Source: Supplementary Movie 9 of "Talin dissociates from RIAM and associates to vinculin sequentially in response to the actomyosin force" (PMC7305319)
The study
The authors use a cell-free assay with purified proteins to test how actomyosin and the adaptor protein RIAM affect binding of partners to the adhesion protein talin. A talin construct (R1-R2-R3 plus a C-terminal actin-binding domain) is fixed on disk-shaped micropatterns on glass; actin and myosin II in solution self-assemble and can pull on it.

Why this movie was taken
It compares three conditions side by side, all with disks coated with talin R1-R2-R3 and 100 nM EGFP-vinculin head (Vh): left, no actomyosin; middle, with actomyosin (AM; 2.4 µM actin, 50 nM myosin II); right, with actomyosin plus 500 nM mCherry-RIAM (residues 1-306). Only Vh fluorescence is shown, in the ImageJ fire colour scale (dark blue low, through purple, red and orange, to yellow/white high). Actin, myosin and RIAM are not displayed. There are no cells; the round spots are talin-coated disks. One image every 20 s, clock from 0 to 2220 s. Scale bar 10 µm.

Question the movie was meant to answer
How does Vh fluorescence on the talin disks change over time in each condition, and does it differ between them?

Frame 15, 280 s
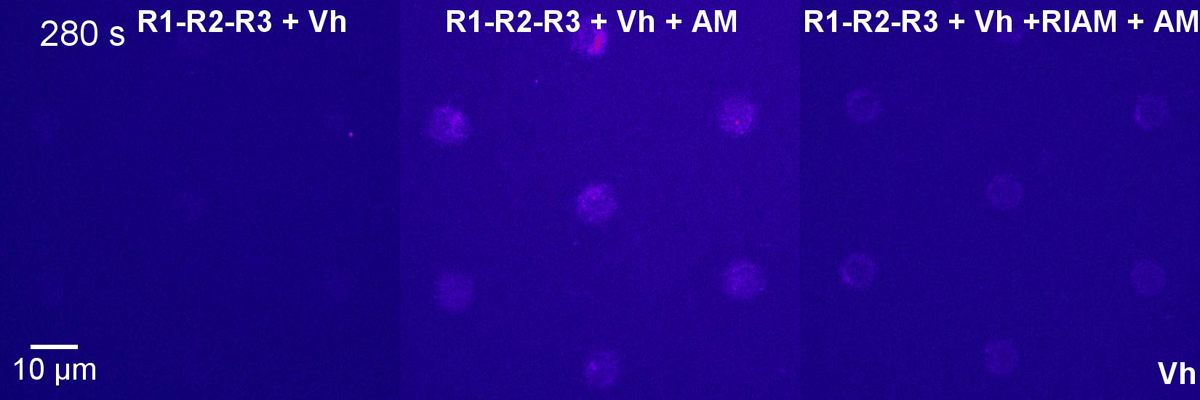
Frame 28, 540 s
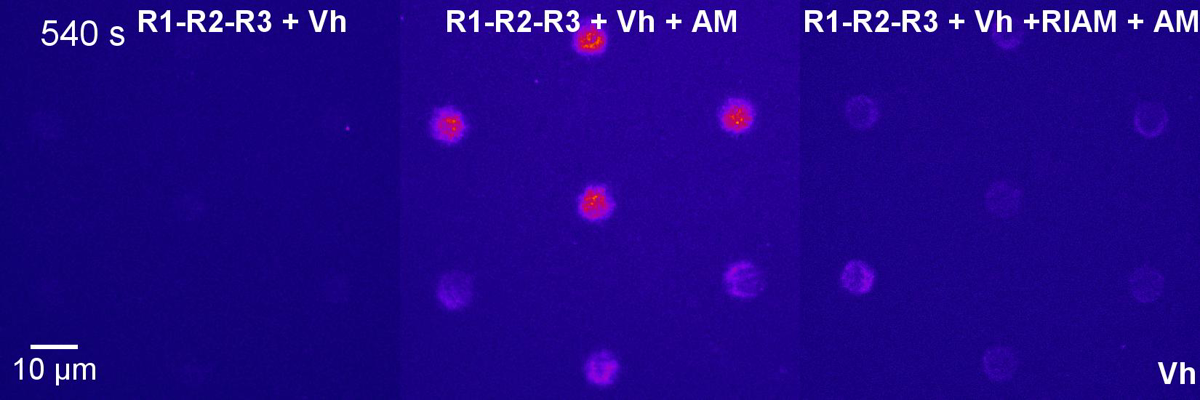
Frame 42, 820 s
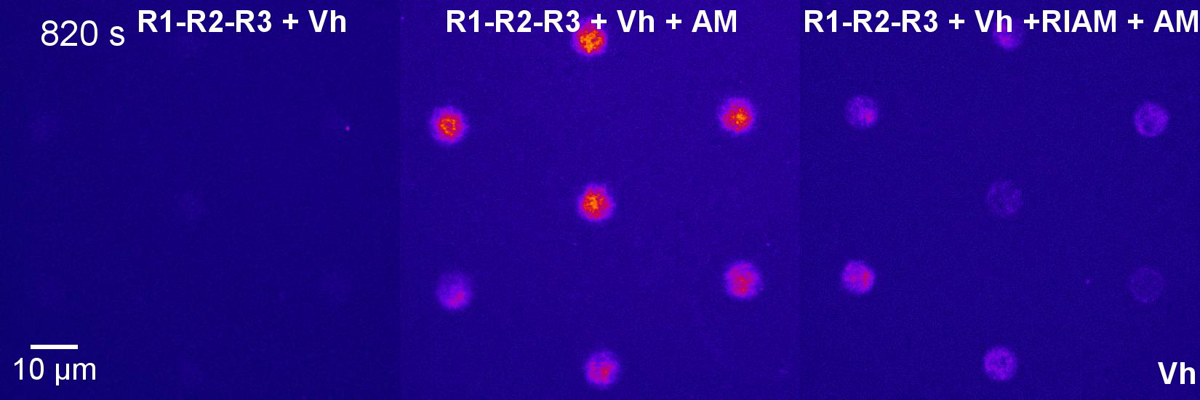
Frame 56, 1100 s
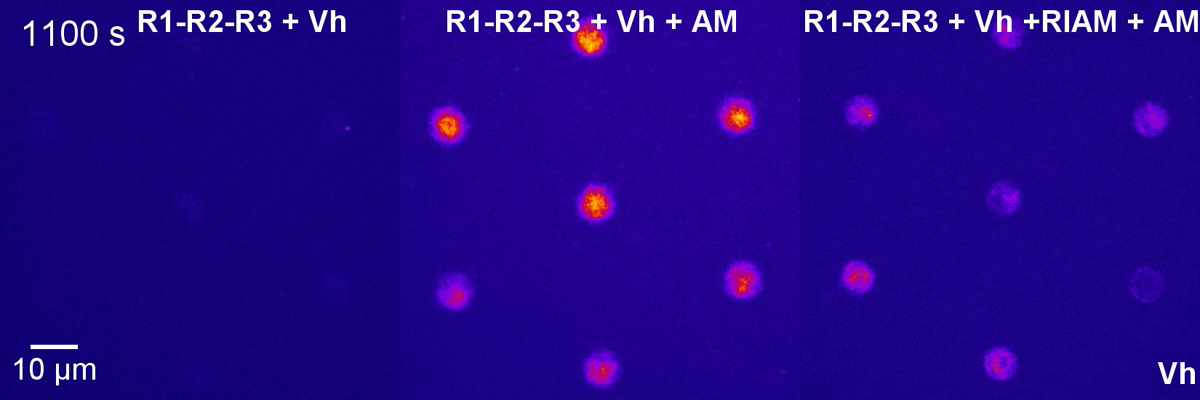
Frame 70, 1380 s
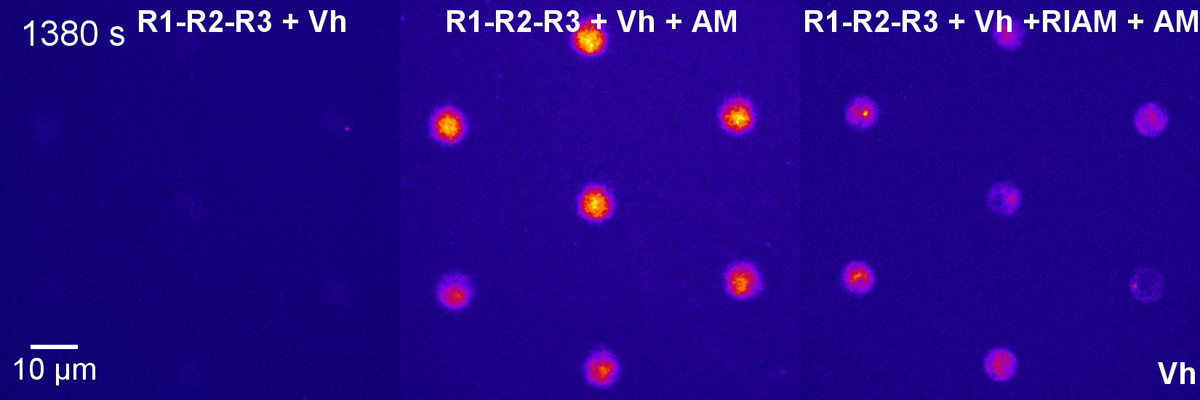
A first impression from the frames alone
Actomyosin drives strong Vh binding to talin, and RIAM delays and caps it without abolishing it. Seen: talin without actomyosin stays near background throughout. With actomyosin, Vh rises on every disk and has no plateau by 2220 s. With RIAM, Vh rises later, stays several-fold lower on the display scale and stalls on several disks. Known: force exposes buried vinculin-binding helices in talin, and RIAM binds folded R2-R3. Inference: RIAM holds talin bundles folded, so pulling opens them less often, and the same actomyosin machine could therefore favour either of two mutually exclusive talin partners. Weaker actomyosin on RIAM disks is not excluded by this movie.

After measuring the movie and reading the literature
RIAM lowers force-driven vinculin binding to talin
Pulling by actin and myosin makes talin-coated spots collect vinculin, and adding RIAM cuts the amount to roughly a third; this is the paper's own headline result, and why RIAM does it is not tested by this movie.

The tests that would settle the cause cannot be run on this movie: actin, talin and RIAM are not shown on these disks, and there is no RIAM dose series or talin-binding-dead RIAM. What follows is confirmed for the observation and only partly supported for the mechanism.

Vinculin head (Vh) rises on 6 of 6 measurable disks with actomyosin (7.4 to 112 display units) and on 6 of 6 with RIAM added, but only from 2.9 to 38.8; without actomyosin, 6 disks stay near background. Every RIAM disk ends below every control disk. All 6 control disks still climb at 2220 s, while 3 of 6 RIAM disks are flat or falling and 3 creep upward. Nothing saturates. The delay is less secure: RIAM disks reach 10% of their own rise about 150 s later, but 50% at the same time, and on R11 the RIAM disks start earlier than controls. Each condition is one field here.

The Vh rise repeats in 2 of 2 movies that can show it. The RIAM effect on R1-R2-R3 has no second movie. On R11, RIAM disks end as high as controls (157 against 148, 6 disks each), against a general poisoning of motor or Vh.

The authors' explanation, that RIAM holds R2-R3 folded, remains the best at about 60%. RIAM falls after actin arrives and before most Vh binds. Mechanical stabilisation is inferred, not seen.

Two results count against taking it as proven. The RIAM disks hold 2.5 times less Vh before the rise, well above sham-disk noise, and fold gain over baseline is similar. The same starting gap is visible in Fig. 5d. And in Movie 1 Vh gain follows actin amount disk by disk (r = 0.98, 5 disks), so unseen differences in actin matter. My own counter-argument is also weakened: control-disk baseline follows uneven illumination (r = 0.91), so baseline is not a clean talin gauge, and Movie 10 does not show baseline predicting the end level.

The finding is the paper's stated conclusion, in Fig. 5 and the text. The mutual exclusion of RIAM and vinculin was reported in 2013 in a paper I could not open. Nothing is new beyond the caution about the starting gap. The next test is to label talin and actin on the same disks across RIAM doses.

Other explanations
1. Less talin or different effective brightness in the RIAM chamber (about 15% as main cause). For: 2.5-fold gap before the rise, similar fold gain, baseline-gain r = 0.93 (AM) and 0.70 (RIAM), n = 6 each. Against: in AM, baseline also follows local background (r = 0.91), so uneven illumination explains part of that correlation; in RIAM it does not (r = 0.09). In Movie 10 a slightly lower RIAM baseline (1.16 against 1.44) goes with an equal end level. The no-actomyosin panel has the lowest baseline of all. The paper repeated the experiment twice.
2. Weaker or later actomyosin on RIAM disks (about 12%). For: in Movie 1 Vh gain tracks actin, r = 0.98 on 5 disks, and baseline tracks actin too, r = 0.77; later 10% time here; one nearly silent RIAM disk of 6. Against: strong actin asters with 100 nM RIAM, and R11 with 3 uM RIAM starts earlier than controls (240-300 against 360-420 s). Not excluded at 500 nM on R1-R2-R3.
3. RIAM lowers force-free Vh binding by occupying overlapping R2-R3 sites (about 10%, may add to the main cause). For: lower pre-rise Vh. Against: Supplementary Fig. 4 shows 500 nM Vh does not significantly lower RIAM binding (P = 0.068); the converse is not shown.
4. Saturation, bleaching, focus, RIAM soaking up soluble Vh (about 3%). No saturation, stable background, whole-disk integration keeps the gap; reported RIAM-Vh Kd is 5 uM and R11 is unaffected.

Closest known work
PMC7305319 (source, opened): same finding and same explanation; nothing left as new except the caution about the pre-rise gap.
PMC3605642 (Goult 2013; tried, not available; title from a reference list): RIAM and vinculin binding to talin mutually exclusive; the source adds actomyosin force.
PMC12412656 (opened, passages): restates that RIAM binds folded R3 exclusively of vinculin; cardiomyocytes.
PMC12871151 (opened, passages; preprint): forced long-lived RIAM-talin engagement in cells, discusses RIAM-vinculin exchange.
PMC11532549 (opened for RIAM): cites the source; no repeat of this test in those passages.

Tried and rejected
Saturation, background drift and background-ring choice as causes. Sham disks to test whether the pre-rise gap is noise: it is not. Delay as sole cause: onset alignment leaves a two-fold gap. Baseline as a clean talin gauge: rejected, since in AM it follows illumination and in Movie 1 it goes with actin. Ring-first Vh as a RIAM effect: rings also occur on R11 without RIAM. Late bright puncta: brief and mobile, probable aggregates. Movie 7 as a dose comparison: separate display scale. One eighth object found in Movie 7 and one in Movie 10 were label text or scale marks, not disks, and were not counted.

